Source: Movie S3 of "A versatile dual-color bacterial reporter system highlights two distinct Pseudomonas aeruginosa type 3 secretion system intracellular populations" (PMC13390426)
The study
The authors build a two-colour reporter plasmid for gram-negative bacteria and use it to follow expression of the type III secretion system (T3SS) of Pseudomonas aeruginosa during infection of host cells.

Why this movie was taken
It follows infected cultures in medium with two antibiotics aimed at bacteria outside the host cells. Human corneal epithelial cells (hTCEpi, telomerase-immortalized) were incubated for 3 h with wild-type P. aeruginosa PAO1F carrying pCG-PexoS-mS; planktonic bacteria were then removed and the medium replaced with one containing amikacin and polymyxin B. Green is sfGFP, made constitutively by the bacteria. mScarlet-I reports activity of the promoter of the T3SS toxin gene exoS; it appears to be the magenta here, though the legend does not state the colour. Grey is the transmitted-light image. Single panel, 40x air objective, one image every 5 min; the methods say imaging began 3.5 h post-infection. No clock or scale bar is visible in the frames supplied.

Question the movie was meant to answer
What happens over time to the signals of bacteria outside and inside the host cells in this medium?

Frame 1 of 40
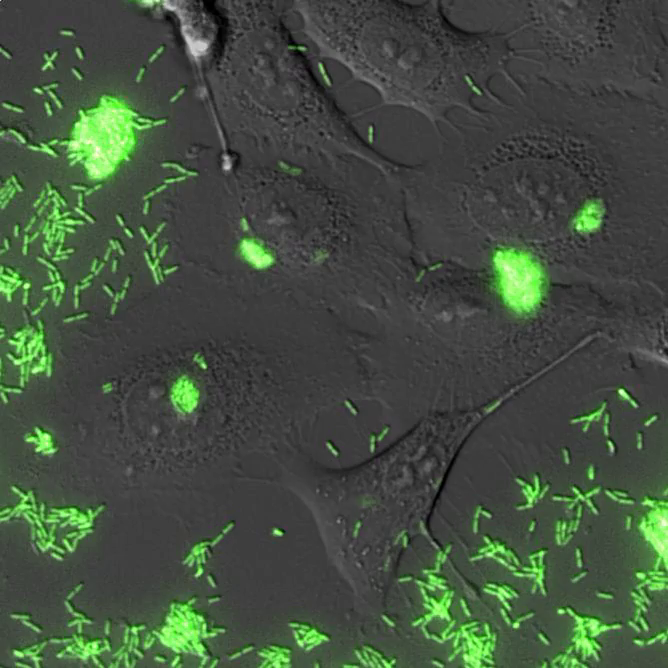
Human corneal epithelial cells share this field with *P. aeruginosa*, which can inject T3SS toxins across a host membrane and can also survive after being internalized. ExoS, one of these toxins, disrupts host actin and trafficking; in other work its promoter is switched on by host contact or low calcium. Here constitutive sfGFP marks the bacteria, while mScarlet-I reports exoS promoter activity rather than injection itself. Polymyxin B damages the bacterial envelope and amikacin blocks translation, but both enter host cells poorly, so the test is whether bacteria outside lose their signal while sheltered ones persist and induce exoS.

At the start, nearly all exposed bacteria retain strong sfGFP: rods and clumps crowd the bare surface between host cells, with only an occasional grey, already dark rod among them. That shows retained protein, not survival, because sfGFP can outlast growth. No clear mScarlet-I is visible, so exoS is either off or its reporter has not yet accumulated and matured. Most epithelial cells remain flat and spread, with distinct nuclei, although one has contracted and trails a thin process. Fewer bacteria lie over the cells. A tapered cell beside the crowded surface carries a few scattered rods, dimmer than those outside, and compact clusters sit beside other nuclei. Either could be internalized, but a single plane cannot separate inside from outside; the large blurred clumps probably sit above the cells.

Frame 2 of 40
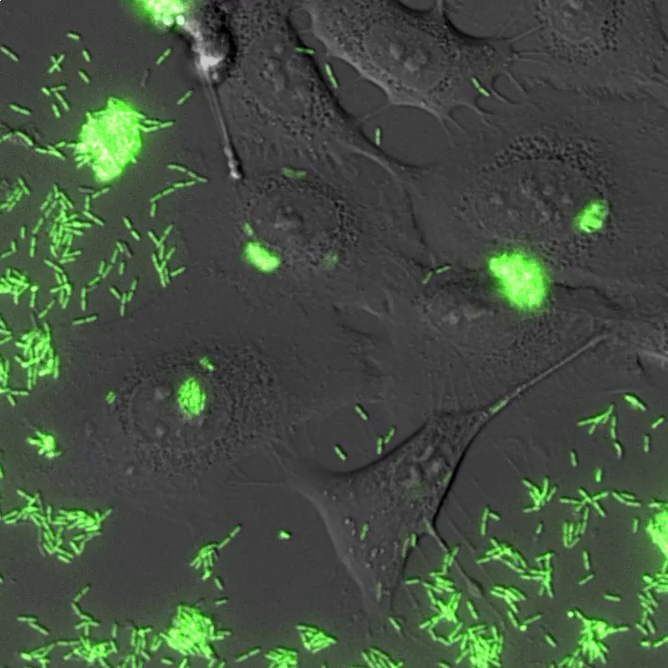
A few bacteria on the bare surface are losing cytoplasmic sfGFP one at a time, probably as polymyxin B breaches their envelopes. Several single rods that glowed five minutes ago now persist as grey bodies in transmitted light, while rods touching them stay fluorescent. Bleaching should dim neighbours together, so this cell-by-cell loss fits leakage of sfGFP through a damaged envelope, leaving the cell shell in place.

Most exposed bacteria still hold their sfGFP, and their chains and clusters have neither grown nor scattered. That fits amikacin arrest, but five minutes is too short to judge. The compact clusters associated with epithelial cells stay bright, with only slight rearrangement in two of them, and no mScarlet-I has appeared. The contracted cell's process has changed shape at its tip; the other epithelial cells remain spread.

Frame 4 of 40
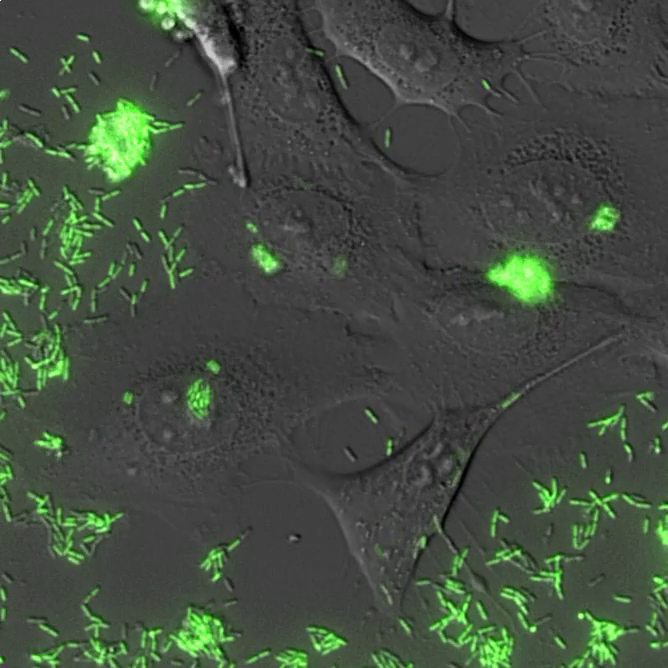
The exposed bacteria are now losing their envelopes faster, and more rods go dark in the second five minutes than in the first. On the bare surface, single rods and chain members turn into grey bodies one by one, often beside a still-bright neighbour, so the cells keep their shape while sfGFP is lost. That strengthens the case for polymyxin B permeabilization over bleaching or lysis; the staggered timing probably reflects differences between cells in envelope damage. Small clusters are not spared, since several now contain dark rods, while the large clumps stay bright, perhaps partly because stacked cells add their signals.

Lying over an epithelial cell is not protection in itself: a pair beside one nucleus and another near a cell border fade, so these were probably on the outer surface. The compact clusters by nuclei persist, although one has dimmed and loosened somewhat. No mScarlet-I is visible. The contracted epithelial cell keeps changing shape and now shows rounded, bleb-like protrusions next to its bacterial clump, suggesting injury.

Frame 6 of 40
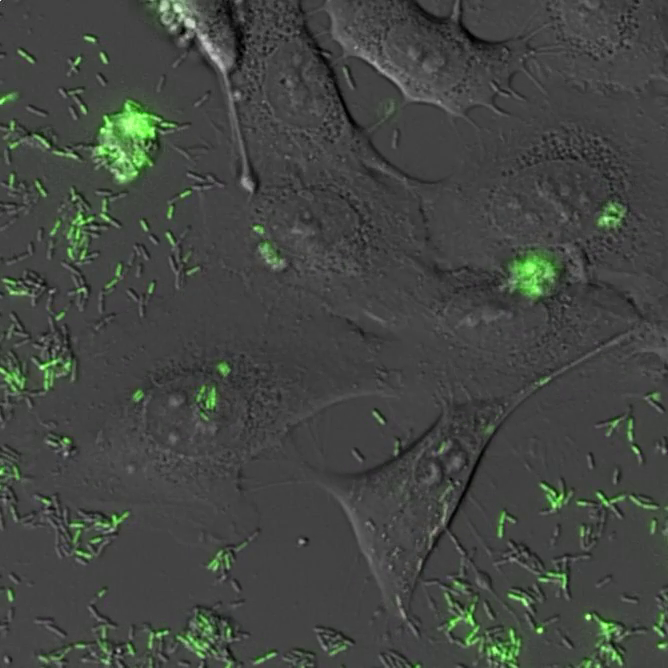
Envelope failure now sweeps through the exposed bacteria, and a large share of the rods on the bare surface have gone dark in ten minutes. Loss is still close to all-or-none: chains mix dark and bright rods, and the dark bodies stay in place, so polymyxin B permeabilization without lysis remains the best reading.

The large clumps are now failing too. Dark rods show in the one on bare surface, the one at the cell border has dimmed, and the one on the contracted cell has lost most of its sfGFP, so packing delayed the damage rather than preventing it. Some perinuclear clusters also fade or loosen, which argues that they were at least partly outside.

In the tapered epithelial cell, a few fluorescent rods change position between images while exposed rods stay put. These bacteria may be inside and motile, though transport by the host or movement on its surface is possible. A faint tint along that cell's edge is too weak to call mScarlet-I.

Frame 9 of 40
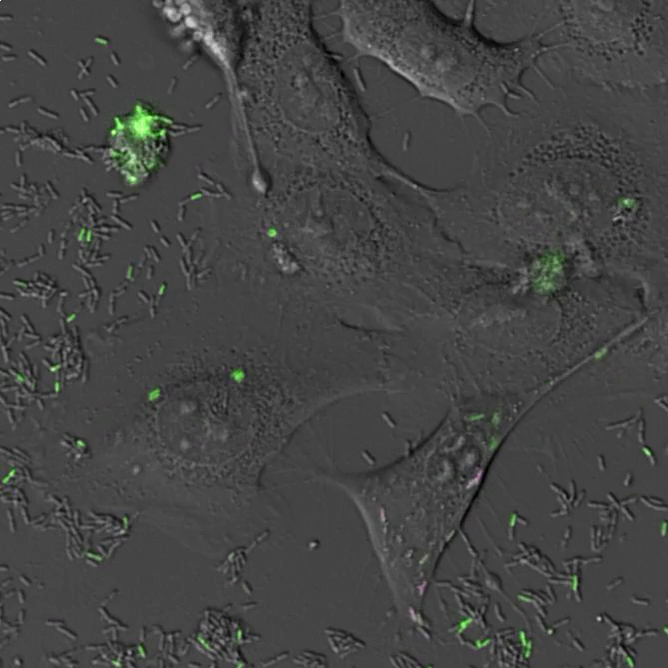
The bacteria are separating into two populations. Outside the host cells, envelope failure is nearly complete: about one in twenty exposed bacteria keeps most of its sfGFP by 40 min, and the rest remain as dark, intact bodies. The clump on the contracted cell is dark, while the bare-surface clump still holds signal in its core. A group of rods over one nucleus goes dark rod by rod, and its last member fades in this interval, so this group was outside its host, either on top or in the gap underneath.

In the tapered epithelial cell, mScarlet-I now appears in several small bodies along its edge and at its tip, so the faint tint I dismissed was probably its onset. No exposed bacteria show it, which fits exoS induction in an internal, antibiotic-sheltered niche. Because mScarlet-I must mature, the promoter probably fired earlier, and some signal may come from protein already made. Fluorescent bacteria there keep changing position, which makes an intracellular location more likely.

Two compact clusters beside that same nucleus stay bright and lack mScarlet-I while the group over it dies. They may be enclosed in vacuoles with exoS off, though slow killing outside is still possible.

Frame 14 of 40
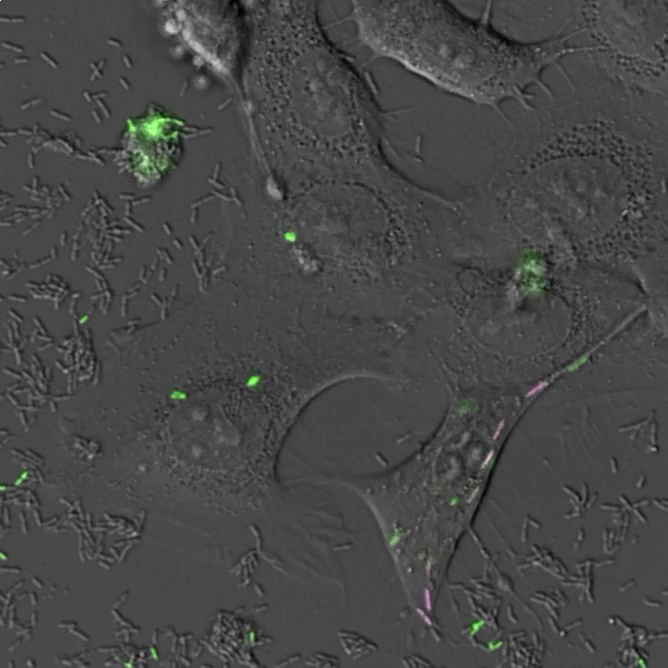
Bacteria in the tapered epithelial cell are strengthening exoS expression while those outside lose almost all remaining sfGFP. What were small tinted bodies are now distinct mScarlet-I rods, at the tip, along the edge and in the long process. Many change position from image to image, so these are probably live, motile bacteria spread through the cytoplasm, although a pair stays near the tip. Their host remains attached and spread, so promoter activity has not yet brought visible collapse.

Other bacteria there appear sfGFP-only, which could reflect the cell-to-cell variability known for T3SS expression; movement between channel exposures could also split one rod's signals.

The compact clusters by two nuclei stay bright without mScarlet-I. The one beside the darkened clump roughly doubles its total sfGFP in these 25 minutes and enlarges, and the other two gain more modestly. Amikacin would stop new sfGFP being made, so the gain favours a sheltered, probably vacuolar, exoS-off population over slow killing outside, although a change of focus could add to it. A cluster beside a third nucleus went dark, so it was probably exposed. The bare-surface clump still protects some members' sfGFP.

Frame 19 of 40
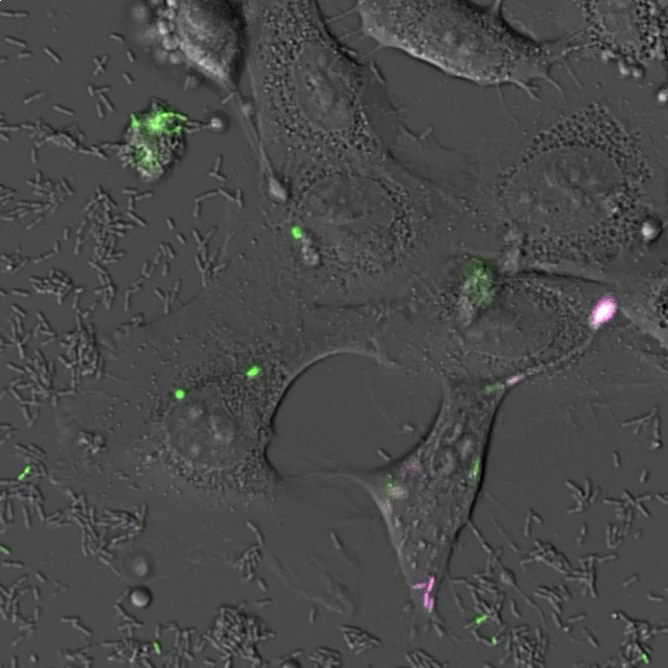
The exoS-expressing bacteria are now collecting at the far end of the tapered cell's long process. mScarlet-I rods that were spread along the cell's edge entered the process, and within about ten minutes its end swelled into a rounded bulb bright in both reporters. Most of this brightening probably comes from crowding, since rods left the cell body as the bulb formed, though new expression may add to it. Confinement within the thin process strengthens the case that they are intracellular.

The bulb has pulled back from its former anchorage and the process now curves, as if tension was lost. ExoS can disrupt actin and adhesion, but ordinary tail retraction is also possible. The opposite tip now holds about four mScarlet-I rods instead of two, through division or arrival.

Outside, a few more rods lose sfGFP and none shows mScarlet-I. The compact perinuclear clusters stay bright and exoS-off. The larger, dim cluster slides past its host's nucleus, so it is probably carried on the cell surface.

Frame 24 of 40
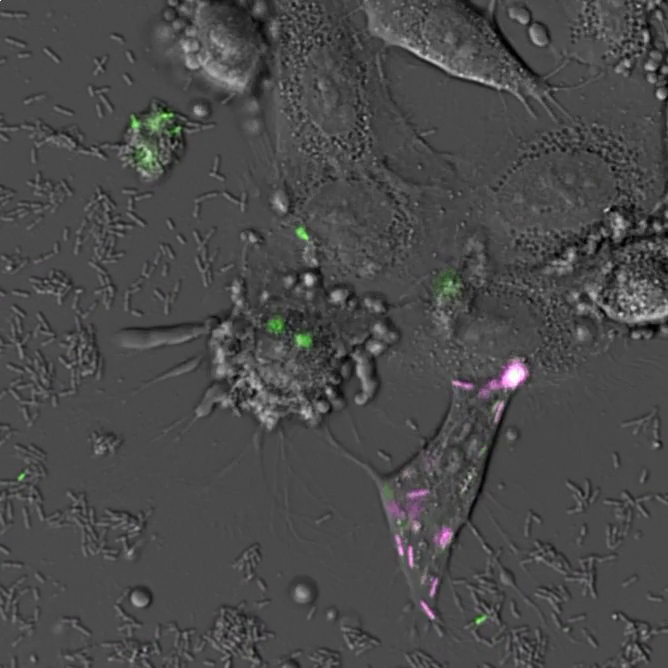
Two epithelial cells suddenly contract while the exoS-expressing bacteria's host stays spread. The cell carrying two compact clusters beside its nucleus pulls in its margins, then blebs and rounds within about ten minutes, leaving retraction fibres; the cell at the far border does likewise. This implies actomyosin contraction and failing adhesion, but lysis is not shown. As it draws in, the first host uncovers the dark rods once seen over its nucleus, still fixed to the substrate, so that group had lain beneath the cell, where the antibiotics evidently reached it. The two bright clusters instead travel with their host, stay exoS-off and keep sfGFP, as expected if enclosed in vacuoles. They need not be the cause: the visible part of the other collapsing cell shows no fluorescent bacteria, and toxin injected earlier from outside could act late. In other work, ExoS delays lytic death of infected corneal cells (PMC8853526), which might help explain the tapered cell's survival.

That cell reels in its process and draws the bacterial bulb to its corner by mid-interval. Its total mScarlet-I signal roughly doubles and many more distinct rods occupy its body, probably through redistribution, new expression and perhaps division. Outside, several remaining single rods lose sfGFP and the large clump loses about half of what it had left.

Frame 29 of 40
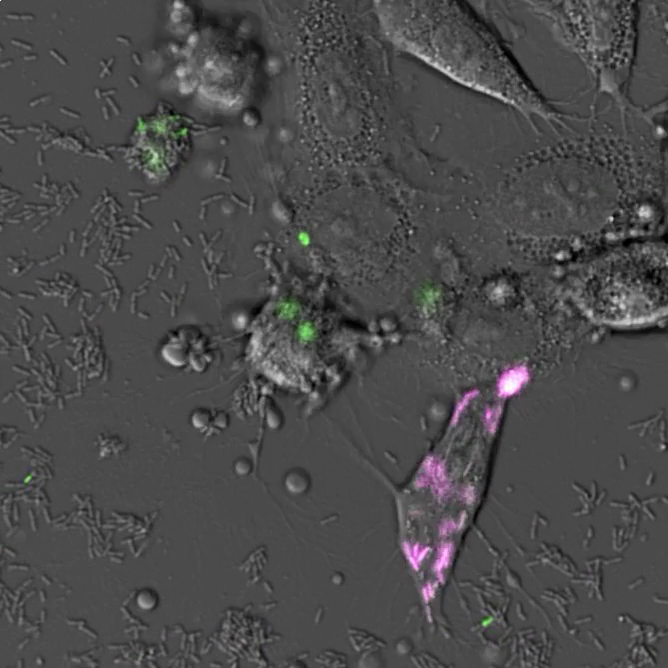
The exoS-expressing bacteria are expanding their occupation of the tapered epithelial cell, probably by dividing as well as accumulating mScarlet-I. Their total mScarlet-I signal rises about 1.8-fold in 25 minutes. The bulb stays bright while the lower cell body gains most, so emptying of the bulb is unlikely to explain the gain. Rods reposition between images and bunch near the lower tip; the hazy central patch is probably bacteria moving or out of focus. sfGFP-only rods are harder to find, which suggests that more of this population has switched exoS on. The host narrows slightly but remains attached and unblebbed.

The contracted neighbour shrinks further, its last long process shortens and beads into blebs, and its fine blebs give way to fewer, swollen ones. Its two clusters look softer, probably lifted out of focus, but still lack mScarlet-I, so host contraction has not visibly triggered exoS. They also keep their sfGFP, so polymyxin B has probably not reached them and the host is unlikely to have lysed. The border cell's blebbing subsides.

Outside, only a few isolated rods stay bright, and the large clump again loses about half its remaining sfGFP, with no regrowth or exoS induction. Killing therefore continues slowly.

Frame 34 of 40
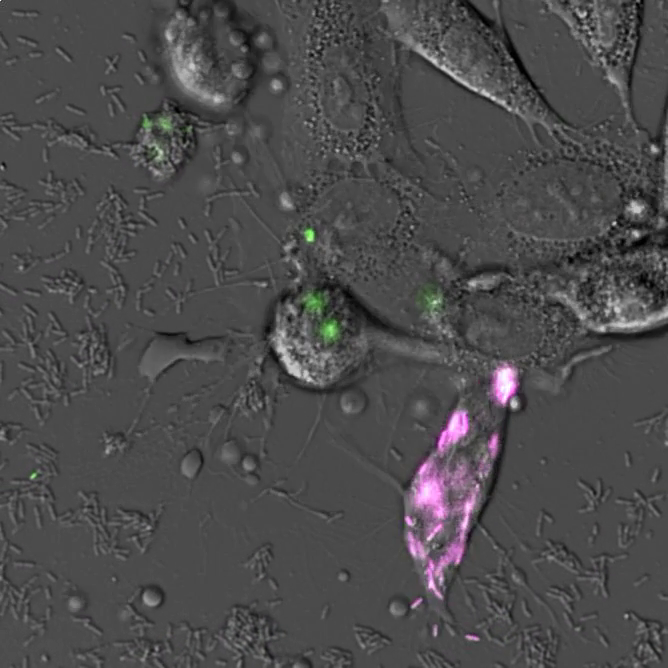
The exoS-expressing bacteria keep increasing in the tapered cell, and a few now lie beyond its visible margin. Total mScarlet-I rises about 1.6-fold, nearly all of it in the middle and lower body while the bulb end barely changes, so crowding alone is unlikely to explain the gain and division probably contributes. One labelled rod appears past the lower tip early in the interval and three by its end. Since no exposed bacteria had shown mScarlet-I, these probably came from this host, either leaking through a failing membrane or lying in thin processes too fine to resolve. The farthest rod lies along a faint thread running out from the tip, which favours a process. If any are truly outside, the antibiotics should extinguish them and leave dark bodies. The host is narrowing into a spindle, but its bacteria keep their signals and lysis is not shown.

The contracted neighbour partly recovers its form: its blebbing subsides, it smooths into a sphere, a thick process forms and one group of blebs becomes a flat sheet. Its clusters stay sfGFP-bright and exoS-off.

Outside, the last rods by the tapered cell lose sfGFP and the clump's core dims further, so killing continues slowly.

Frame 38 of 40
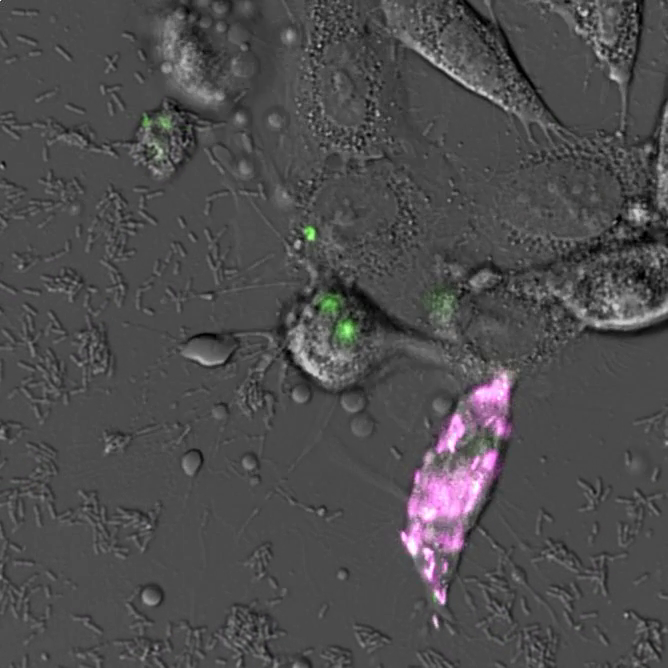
The exoS-expressing bacteria are filling their host almost end to end, and the old bulb stops being a separate compartment. Within ten minutes its tight mass opens into the upper cell body as the host shortens there, so some of the new crowding is redistribution. Total mScarlet-I still rises about 1.4-fold, almost all in the middle and lower cell, so continued division and reporter build-up are likely too. The spindle-shaped host stays attached with a continuous margin, so exoS activity and a heavy bacterial load have not yet visibly lysed it.

The labelled rods beyond the lower tip vanish one by one, then one reappears near the tip. Killed bacteria elsewhere have stayed in place as grey bodies, but none is left where these rods vanish. They more likely moved back through thin processes than died outside, so leakage is now less certain.

The contracted neighbour's recovery falters: its flat sheet shrinks to a lens and its margin roughens, with clusters still bright and exoS-off. The first cell to contract, beside the large clump, blurs among swollen blebs and is probably lifting off or degenerating, whereas the border cell that rounded later stays attached and sharp. Outside, the last isolated rod on bare surface loses sfGFP; only the clump's dim core remains there.

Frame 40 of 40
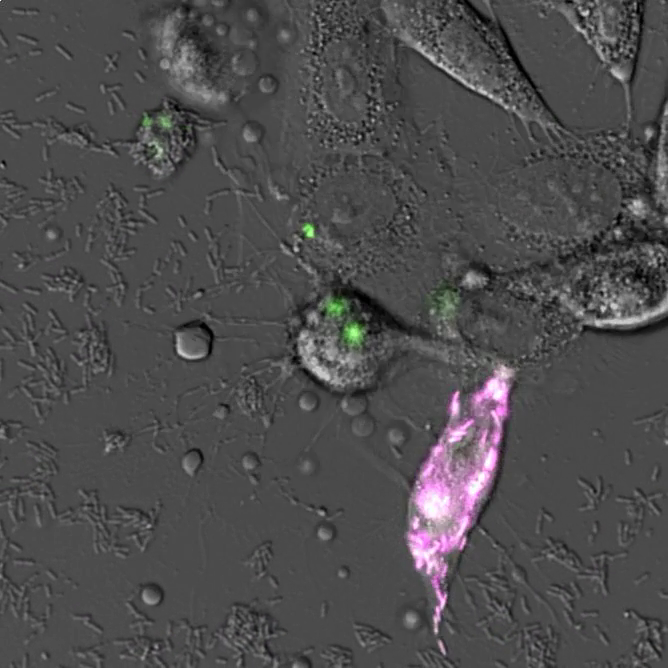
The exoS-expressing bacteria are moving into a narrow extension at their host's lower end. A lone mScarlet-I rod first lies farther out; five minutes later several rods line up end to end between it and the cell body. This single-file arrangement fits confinement in a thin, membrane-bound process better than free escape, so leakage looks less likely, though rupture at the far end cannot be excluded. Inside the body, rods redistribute along the margins and a bright patch condenses in the lower half. The host remains attached, and one rod pushes out from its upper flank.

The contracted neighbour's lens-shaped sheet rounds into a compact polygon held by fine threads, probably an isolated fragment losing tension. Its two clusters remain sfGFP-bright and exoS-off.

Outside, only the clump's dim core remains. The movie ends with exposed bacteria dark and not regrowing, while sheltered bacteria split into a motile, exoS-on population and compact exoS-off clusters that are probably vacuolar.

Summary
The antibiotics separate bacteria by where they live. Polymyxin B probably permeabilizes exposed bacteria, which lose sfGFP one by one but keep their rod shape. About a quarter of sampled exposed bacteria keep most of their signal at 25 min (frame 6) and about one in twenty at 40 min (frame 9); by 195 min (frame 40) only a dim clump core remains on bare surface. Bacteria sheltered in a tapered epithelial cell switch on exoS: mScarlet-I is faint by 30 min and distinct by 40 min (frame 9), on rods that change position. By 90 min (frame 19) many crowd into a bulb at the end of the host's process, which the host then reels in. Total mScarlet-I rises about tenfold from frame 19 to frame 40, probably by division and reporter build-up, and labelled rods finally enter a thin lower extension. Small compact clusters beside two other nuclei gain sfGFP over the first 90 min and stay exoS-off, probably in vacuoles. Their hosts diverge: one contracts at 105-115 min (frames 22-24), uncovering dead bacteria that had lain beneath it, while the other stays spread. The tapered host narrows to a spindle without visible lysis.

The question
Outside the host cells, most bacteria lose sfGFP within 40 min and nearly all by 90 min, with a slow tail in the clump, and show no mScarlet-I or regrowth (frames 1, 6, 9, 19, 40). Inside the tapered cell, mScarlet-I appears by frame 9 and increases in extent and brightness through frames 29 and 40. Compact, probably internal clusters keep sfGFP without mScarlet-I. The movie answers clearly for exposed bacteria, but only partly for internal ones: location is inferred from antibiotic survival, movement and confinement to the cell outline, and exoS induction is seen in one host only. In the paper's companion movie with amikacin alone (Movie S2), bacteria on bare surface are still sfGFP-bright hours later, which points to polymyxin B rather than bleaching or amikacin, although the movies may differ in other ways. Lost sfGFP suggests killing but does not measure viability.

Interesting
1. ExoS state sorts by host or compartment. Labelled rods spread through one cell, while compact clusters elsewhere stay off for 195 min. Other work finds T3SS-on bacteria in the cytosol and T3SS-off bacteria persisting in vacuoles, and vacuole escape needs the T3SS (PMC9765609). The pattern here fits, but compartments are not marked. Test with vacuole-membrane markers and T3SS or exoS mutants, recording whether escape or mScarlet-I comes first.

2. The heavily colonized host remains attached while a neighbour with exoS-off clusters contracts at 105-115 min. ExoS delays lytic death in these cells (PMC8853526), and T3SS-null bacteria confined to vacuoles can kill them partly through caspase-4 (PMC10597407); earlier injection from outside is another possibility. The neighbour's clusters keep sfGFP, so it probably has not lysed. Confidence is low with one cell each. Test many cells with a membrane-impermeant dye, comparing wild type with an exoS mutant and caspase-4 knockout hosts.

3. The bare-surface clump's core keeps sfGFP long after most single rods go dark, though the clump falls to about 1% of its starting signal by 165 min (frame 34) and then holds steady. Packing or matrix may slow polymyxin B entry, or the core may hold low-metabolism cells; in *E. coli*, polymyxin B killing needs metabolic activity (PMC12578643). The delay is clear; survival is unknown. Test with labelled polymyxin, a permeability dye and regrowth after washout.

